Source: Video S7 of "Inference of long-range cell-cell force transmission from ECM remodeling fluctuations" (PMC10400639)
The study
The authors embed cells in 3D fibrin gels, film them live by confocal microscopy, and measure fibrin brightness next to each cell over time, to test whether these time courses carry information about mechanical interaction between neighbouring cells.

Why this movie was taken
It shows one cell pair from the live imaging and illustrates the manual frame-by-frame quality check made before measurement. The cells are green, probably GFP-actin 3T3 fibroblasts (the caption does not name the cell type). Grey is fluorescently labelled fibrin, its brightness used as a proxy for fibre density. No drug treatment is mentioned. Single panel, apparently the paper's usual side view: vertical is the microscope's axial direction (arrow Z'), and slices about 15 µm thick in total are averaged. The clock runs from 0 to 570 min; the interval is not stated in the caption but is probably 5 min, judging from the frame count. Scale bar 15 µm.

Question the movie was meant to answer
How do the two cells and the fibrin signal look over time, and is every frame suitable for measurement?

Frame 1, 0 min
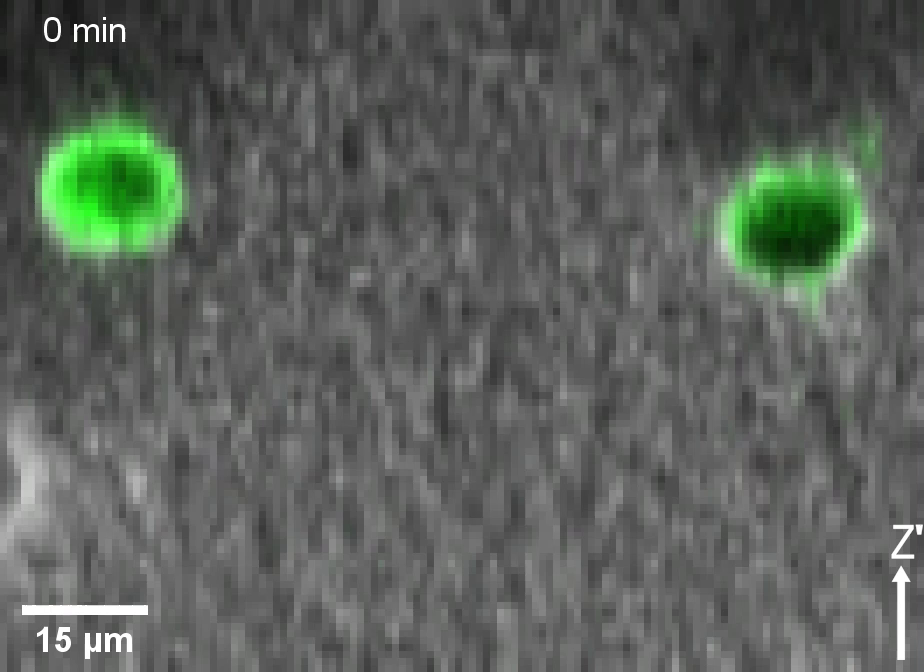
Two cells, probably fibroblasts expressing GFP-actin, sit in a fibrin gel with about 80 µm between their centres, roughly five cell diameters. In fibrous gels, fibroblasts grip fibres through integrins and pull on them with actomyosin. Fibrin stiffens when stretched and buckles when compressed, so contraction draws fibres in, densifies the matrix around each cell and can carry tension far enough to form a dense band between neighbours. The experiment asks whether fluctuations in fibrin density beside one cell carry information about the other, which requires the local fibrin signal to be trustworthy in every frame.

At the start, both cells are still nearly spherical, about 15–17 µm across, and have probably only recently been embedded. The actin reporter is concentrated in a cortical shell around a dimmer interior, as expected before a cell spreads and builds protrusions. The cell on the right has small actin-positive extensions above and below and a thin, patchy fibrin rim, possibly its first grip on the fibres. Its partner shows little surrounding densification, and no dense band joins them, so the matrix looks close to its unremodelled baseline. The fibrin is dimmer above the cells, which may be optical rather than lower density. A brighter fibrin patch below the left cell could reflect another cell outside this slice.

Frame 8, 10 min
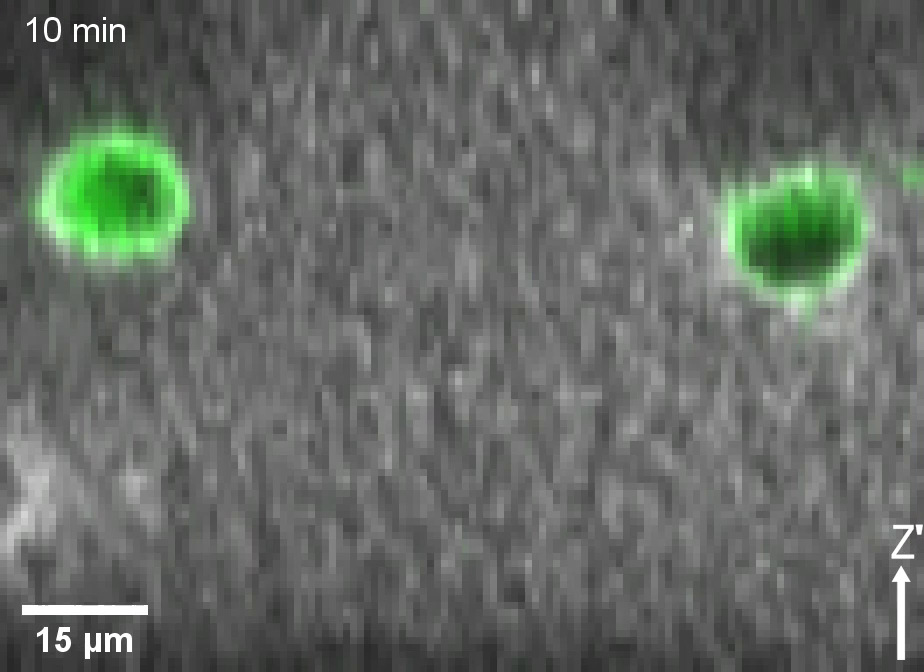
The right cell is probing the gel beside it rather than spreading as a whole. The small actin spot off its upper flank swings outward, away from its partner, shifting about 5 µm, mostly in the first five minutes. This is probably the tip of a thin, actin-supported protrusion whose shaft is too faint to resolve, though a cell fragment or part of another cell is possible. The short protrusion underneath persists beside bright fibrin, consistent with continued grip, but no fibre is seen being pulled.

Both bodies stay rounded with cortical actin and keep their spacing. They shift by about 1 µm in the same axial direction, as does the gel beside them, so sample or focus drift fits better than migration.

Fibrin around the right cell looks brighter, but so do the gel at and above the cells and the cell's dark interior, while the deepest gel dims by about a quarter. Illumination is changing unevenly with depth, so little of this can be credited to contraction. No dense band links the pair yet.

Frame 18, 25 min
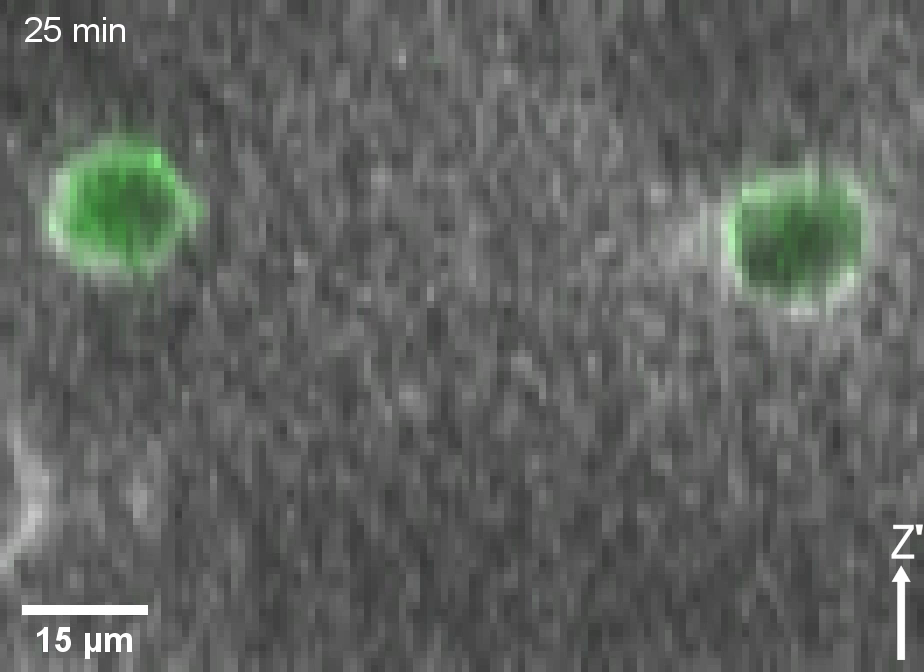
The right cell is probably starting to gather fibrin on the side facing its partner. A fibrin-rich patch is clear there by 20 min and persists at 25 min, reaching several µm into the gel; relative to gel at the same depth, fibrin beside that edge rises from about 1.3 to 1.45 times since the start. Actomyosin pulling through integrin-bound fibres would produce this, though no fibre is seen moving in, and uneven illumination makes so small a rise uncertain. The cell's outlying actin spot and lower protrusion are both lost by 15 min, so the grip I suggested underneath was at most brief.

The left cell stays round until 20 min, then shows an actin-positive point about 2 µm long, also facing its partner. It could be a first protrusion, but one frame cannot show that it is stable or directed.

The deepest gel stays abnormally dark at 15–20 min while the gel above the cells brightens, and actin reporter then drops by about half in both cells at 25 min. Changes shared across the field fit illumination better than fibre rearrangement or actin loss, so fibrin in these frames is doubtful as a density measure. No band joins the pair.

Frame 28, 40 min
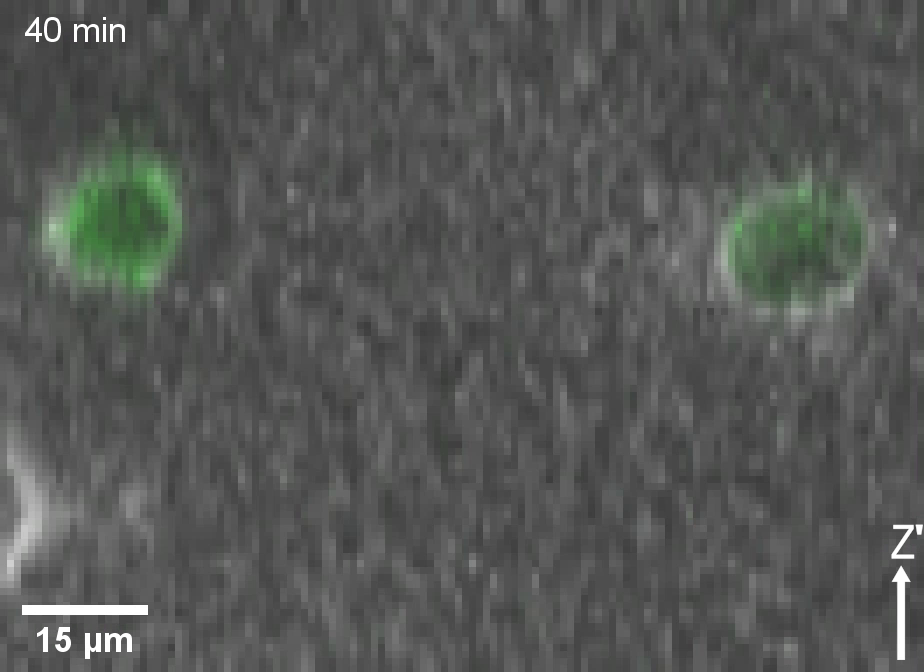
The left cell is still sampling the gel with short-lived protrusions rather than committing to a direction. The point facing its partner is gone by 30 min, so it was not a stable first protrusion. A small extension then shows on its lower outer flank, followed at 35 min by a thin process a few µm long underneath, on the inner side, also lost by 40 min. Such turnover is typical of fibroblasts before adhesions mature.

Fibrin stays enriched along this cell's outer flank throughout, and by 40 min the body looks slightly narrower there, leaving a fibrin-rich cap. This may be matrix held or pulled in by adhesions on that side, though no fibre is seen moving. The right cell remains round, and its inward fibrin patch persists only faintly.

Actin and fibrin signals both brighten at 30 min and then drop together, supporting an acquisition change. Both cells and the fibrin patch below shift together by 1–2 µm, indicating drift. No band has formed.

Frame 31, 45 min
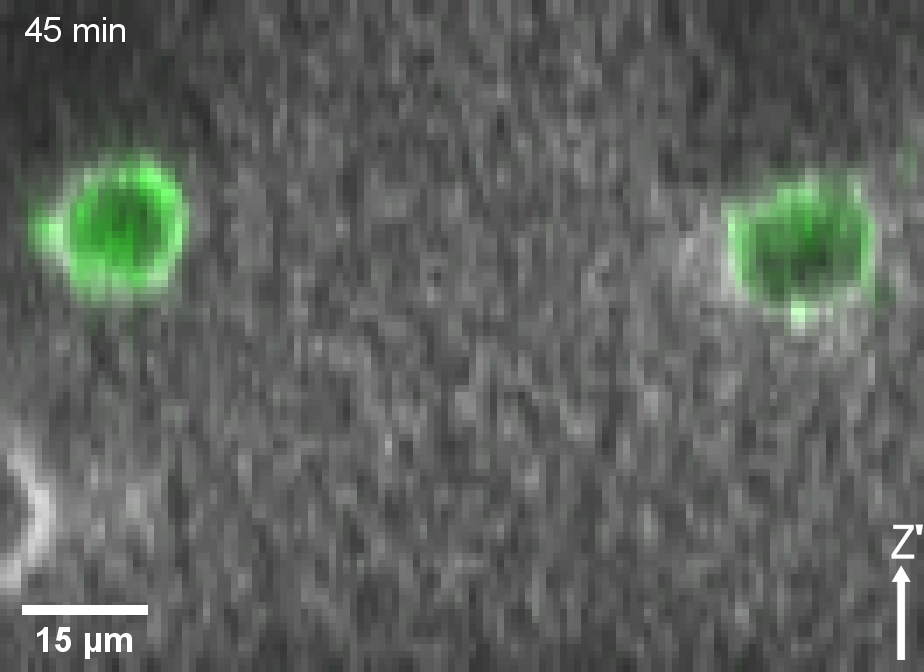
The left cell has an actin-rich protrusion on its outer flank, facing away from its partner, at the spot where fibrin was already enriched. It reaches about 4 µm beyond the body, and its inner part overlaps bright fibrin, as expected if actin polymerisation pushes out a process that grips fibres through integrins. A bleb is possible, though fresh blebs usually start actin-poor. This weakens my reading of the 40 min fibrin cap as matrix left beside a narrowed body: the protrusion may already have been there, too dim to see, because actin signal jumps in both cells now and fibrin brightens too, again suggesting acquisition.

The right cell looks more angular, with a small actin spot underneath on fibrin-rich matrix, perhaps a new contact. Fibrin persists on its inward side. No band joins the pair.

The fibrin patch below the left cell now forms a curved rim around a dark space, supporting a neighbouring object there, possibly an unlabelled cell.

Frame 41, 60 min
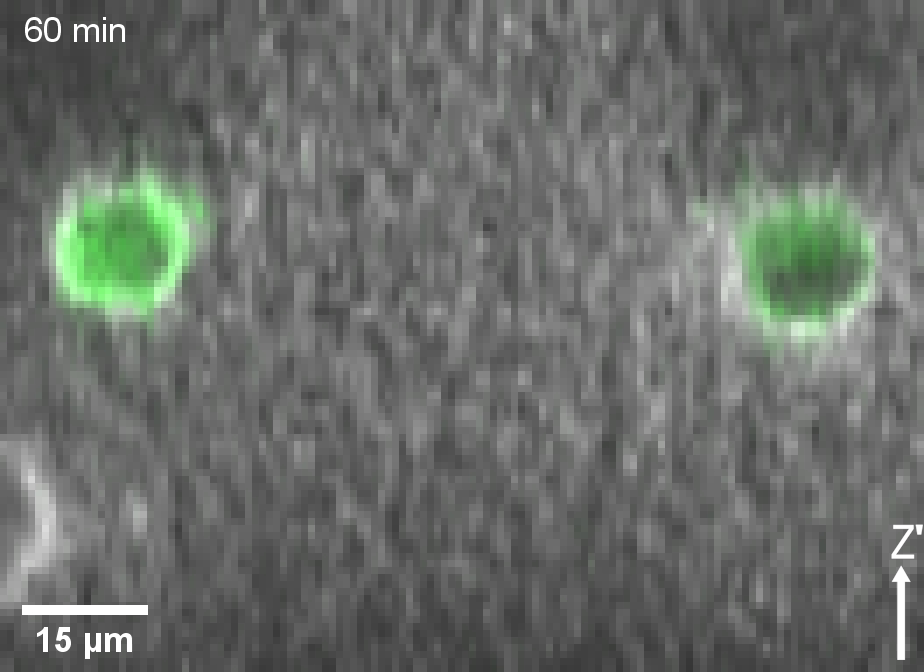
The right cell now keeps a protrusion toward its partner longer than most of its earlier ones. Actin-positive material appears at its upper inward corner by 50 min, reaches about 4–5 µm beyond the body by 55 min and is still there at 60 min, beside the fibrin-rich matrix. Continued adhesion to fibrin there could stabilise it, and pulling could sustain the enrichment, but no fibre is seen moving in. Underneath, its actin spot varies in shape and briefly lengthens at 55 min, while fibrin stays bright along that edge.

The left cell still turns protrusions over within about five minutes. Its outer one is gone by 50 min, so any grip I inferred there was brief. Two short points then form underneath; the inner one is longer at 55 min and mostly withdrawn by 60 min, when another appears on the upper inward flank.

Both bodies stay rounded and shift together by about 2 µm, but the gel beside each moves only about 1 µm. Drift therefore explains roughly half, and the cells may be settling or pulling themselves slightly deeper. Fibrin brightens broadly at 60 min without forming a band.

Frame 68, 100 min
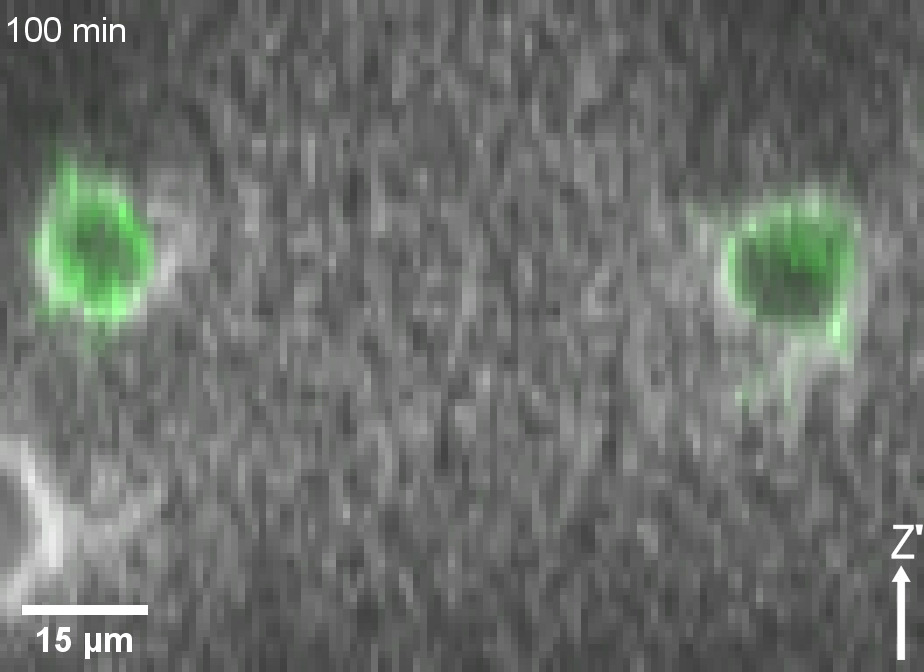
The right cell has made its first sustained protrusion, pointing down the axial direction rather than at its partner. Actin-positive material appears several µm beneath it by 65 min, forms a tapered process roughly 8–10 µm long by 85 min, then fans out. By 100 min the outer lower corner holds the strongest actin, while actin fragments remain beside fibrin-rich strands nearer the middle. Such lasting overlap fits adhesions holding fibres and letting actomyosin gather them. Its smaller process toward the partner also persists, faintly.

The left cell moves away from its partner. Short actin points appear on its outer flank from 70 min, and between 80 and 100 min the whole body shifts about 3 µm outward and narrows slightly, the inner edge withdrawing about 4 µm, while the gel barely moves. Traction by the outer points is plausible, though a brief point on the lower inner flank at 90 min shows that probing continues elsewhere. A fibrin-rich crescent fills the vacated space, probably matrix dragged in by adhesions on the retreating edge.

A fibrin strand now radiates from the neighbouring object's rim, suggesting a contractile cell there. No band joins the pair.

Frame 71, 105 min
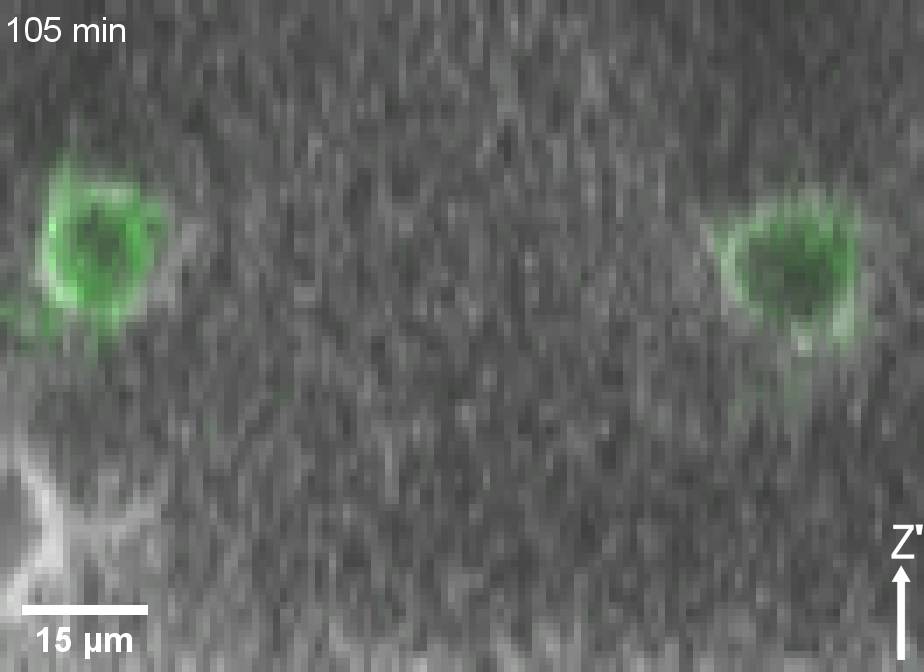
The left cell sends actin out on its lower outer flank, away from its partner: the short point there at 100 min is now a diffuse, patchy extension about 5 µm long, reaching the edge of the view. It appears while actin signal dims overall, so brighter imaging cannot explain it; new polymerisation is likely, though a process tilting into the slice would look similar. The inner upper corner pushes out 1–2 µm towards the fibrin crescent, so the earlier edge withdrawal was at least partly reversible.

The right cell keeps its lower outer corner and a clearer actin point toward its partner, beside a thin fibrin strand. Its deeper fragments are faint, but general dimming prevents calling this retraction. A compact fibrin spot lies directly beneath the body, possibly gathered matrix.

The neighbouring object's angular fibrin rim keeps its shape, and its radiating strand stays distinct as the gel around it dims, so the strand is real structure; a contractile cell pulling fibres there remains plausible. In one step, the mid-depth gel dims by about a fifth and loses texture while the deepest gel brightens, a field-wide illumination change rather than remodelling. No band joins the pair.

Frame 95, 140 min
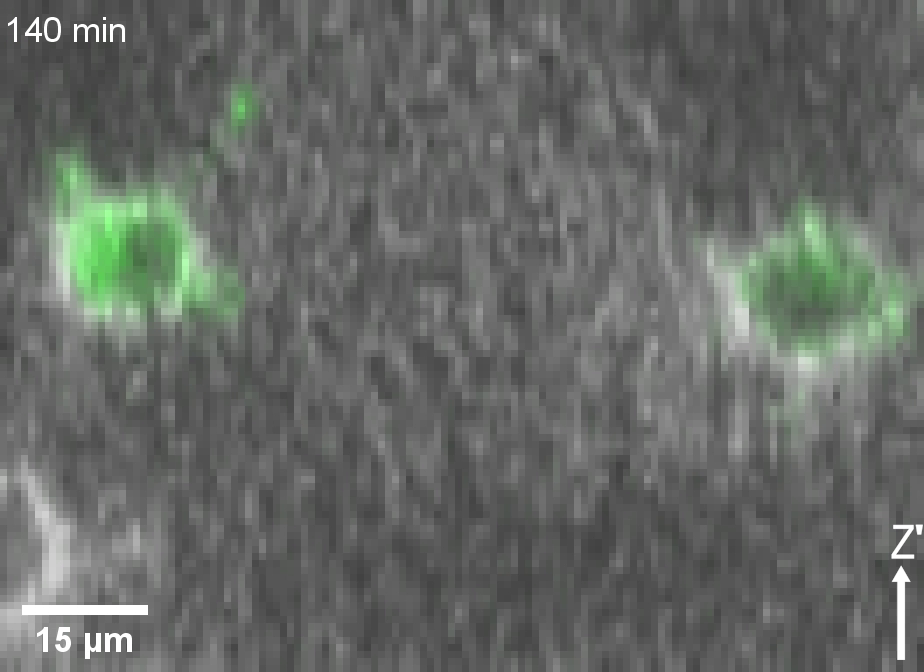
The left cell has progressed from short points to longer processes, probably searching the gel for fibres it can hold and pull. Its lower outer extension is lost by 110 min, too brief to be a stable adhesion. A tapered process from its upper outer corner reaches about 10 µm by 120 min, then fades, leaving a short stub at 140 min. By 135 min actin appears some 14 µm beyond its upper inward corner and condenses to a spot with a faint trail, probably a thin protrusion's tip. A lower inward process also thickens by 140 min. The fibrin crescent disappears by 115 min as the body's inner edge returns, so that matrix was not permanently gathered; by 140 min the whole body has moved about 3 µm back toward its partner.

The right cell's two thin processes beneath have largely faded by 135 min, yet fibrin is brightest along its inward and lower edges at 140 min, consistent with sustained pulling. New actin points appear above and on its outer flank.

The neighbouring object's radiating strands weaken, perhaps through relaxation or leaving the slice. No band joins the pair.

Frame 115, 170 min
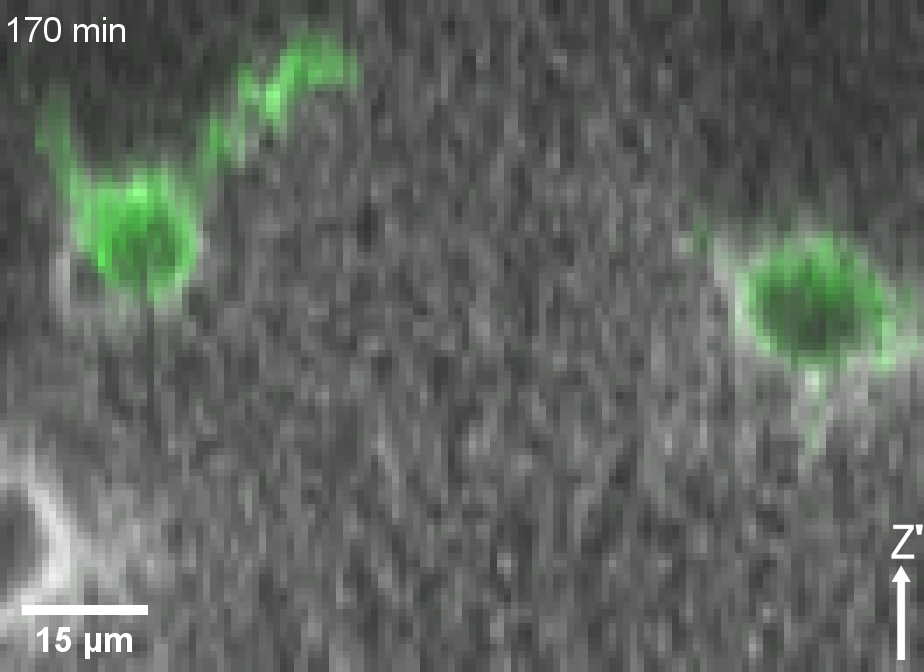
The left cell has built its first large, branched-out shape, probably moving from brief probing to polarised spreading. The outlying actin spot above its inward corner proves to be the tip of a protrusion. It thins and shortens by 155 min, regrows with a fan-shaped, actin-rich end at 160 min, and reaches about 25 µm from the body by 170 min, with actin now along most of its length. It points inward and upward, not straight at the partner. The upper outer process also persists at roughly 10 µm, while the lower inward one is withdrawn after 150 min.

The left body narrows and moves about 2 µm toward these processes, as the right cell moves slightly the other way, so shared drift is unlikely; traction along the processes fits. A fibrin rim stays behind, leaving a dark gap that may be an emptied matrix pocket.

The right cell stays round, keeping fibrin-rich contacts inward and underneath. From about 160 min a third, where actin and fibrin overlap, runs from its lower outer corner out of view, so it may also be pulling on matrix that the frame does not show. Its lower processes reappear, so their fading was not full withdrawal. No band joins the pair.

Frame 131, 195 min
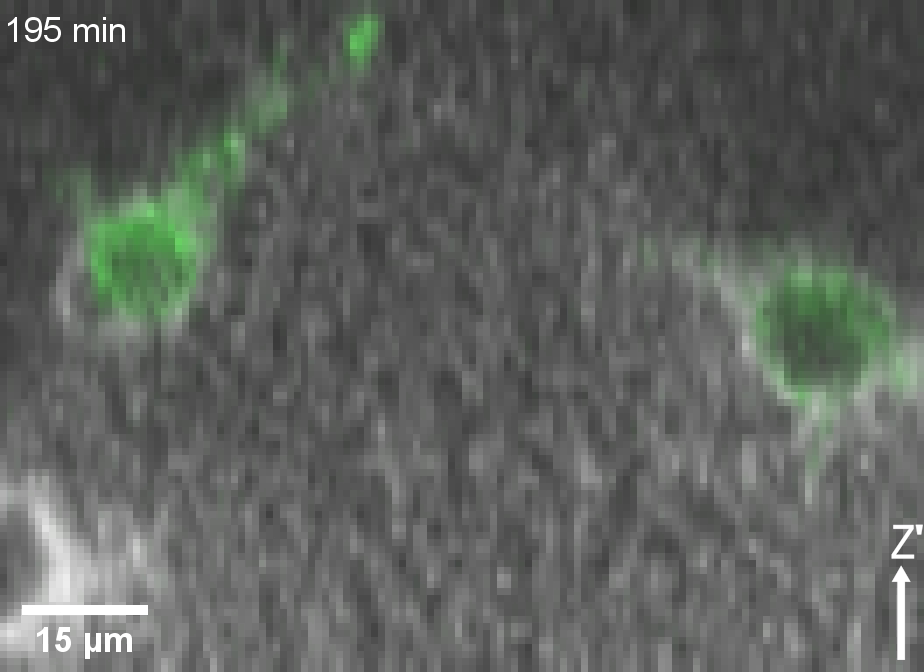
The left cell is consolidating a single dominant protrusion, as fibroblasts do when one process outcompetes others for actin and adhesion. Its inward process lengthens by roughly 5 µm, reaching the upper edge of the view by 185 min. By 195 min the process has a bright actin tip, a patchy shaft and a broader base where actin and fibrin overlap, suggesting grip on fibres along it. The opposing outer process shrinks from 175 min, leaving a detached-looking actin spot until 185 min and then a faint stub. A short point on the lower inner flank lasts only from 185 to 190 min.

The right cell now extends a faint, actin-dotted process about 14 µm toward its partner, alongside a fibrin strand that grows clearer. Pulling could align and bundle fibres there, though protrusion along an existing bundle is also possible. Its lower process briefly broadens, then fades.

Both bodies shift about 3 µm axially and the gel beside them about 2 µm, so most of this is drift; the right cell's excess of about 1.5 µm may be its own movement. The 180 min actin dimming affects both cells, so is probably acquisition. No band joins the pair.

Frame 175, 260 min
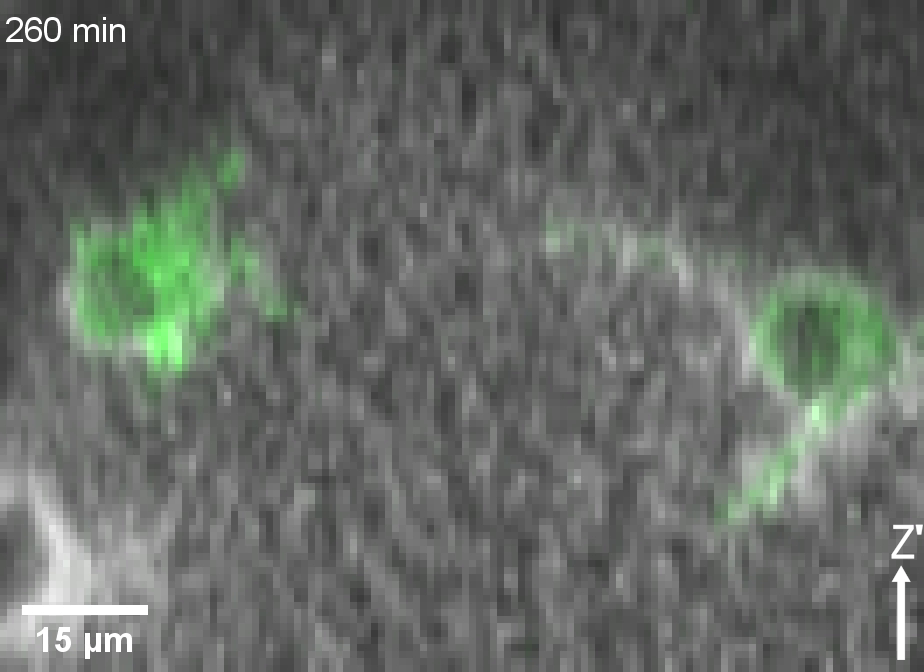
The left cell gives up its dominant protrusion and redirects actin assembly to the flank facing its partner, so my 195 min reading of a consolidated winner held for only about 40 minutes. The long process briefly forks at 225 min and still has an actin-rich tip at 235 min. It then fades and shortens to a stub of about 9 µm by 260 min, probably after losing adhesion. Actin then concentrates in the inner half of the body and at a lower inner spot, while a thin process, first faint at 250 min, reaches about 9 µm toward the partner. The body widens without moving inward.

The right cell's inward process lengthens from about 14 to 25 µm along a curved fibrin strand that also extends, consistent with gripping and bundling fibres. Its lower process swings inward and, by 260 min, spans about 17 µm beside dense fibrin. General brightening at 260 min may exaggerate these signals. Roughly 30 µm of gel still separates the facing tips, with no continuous band.

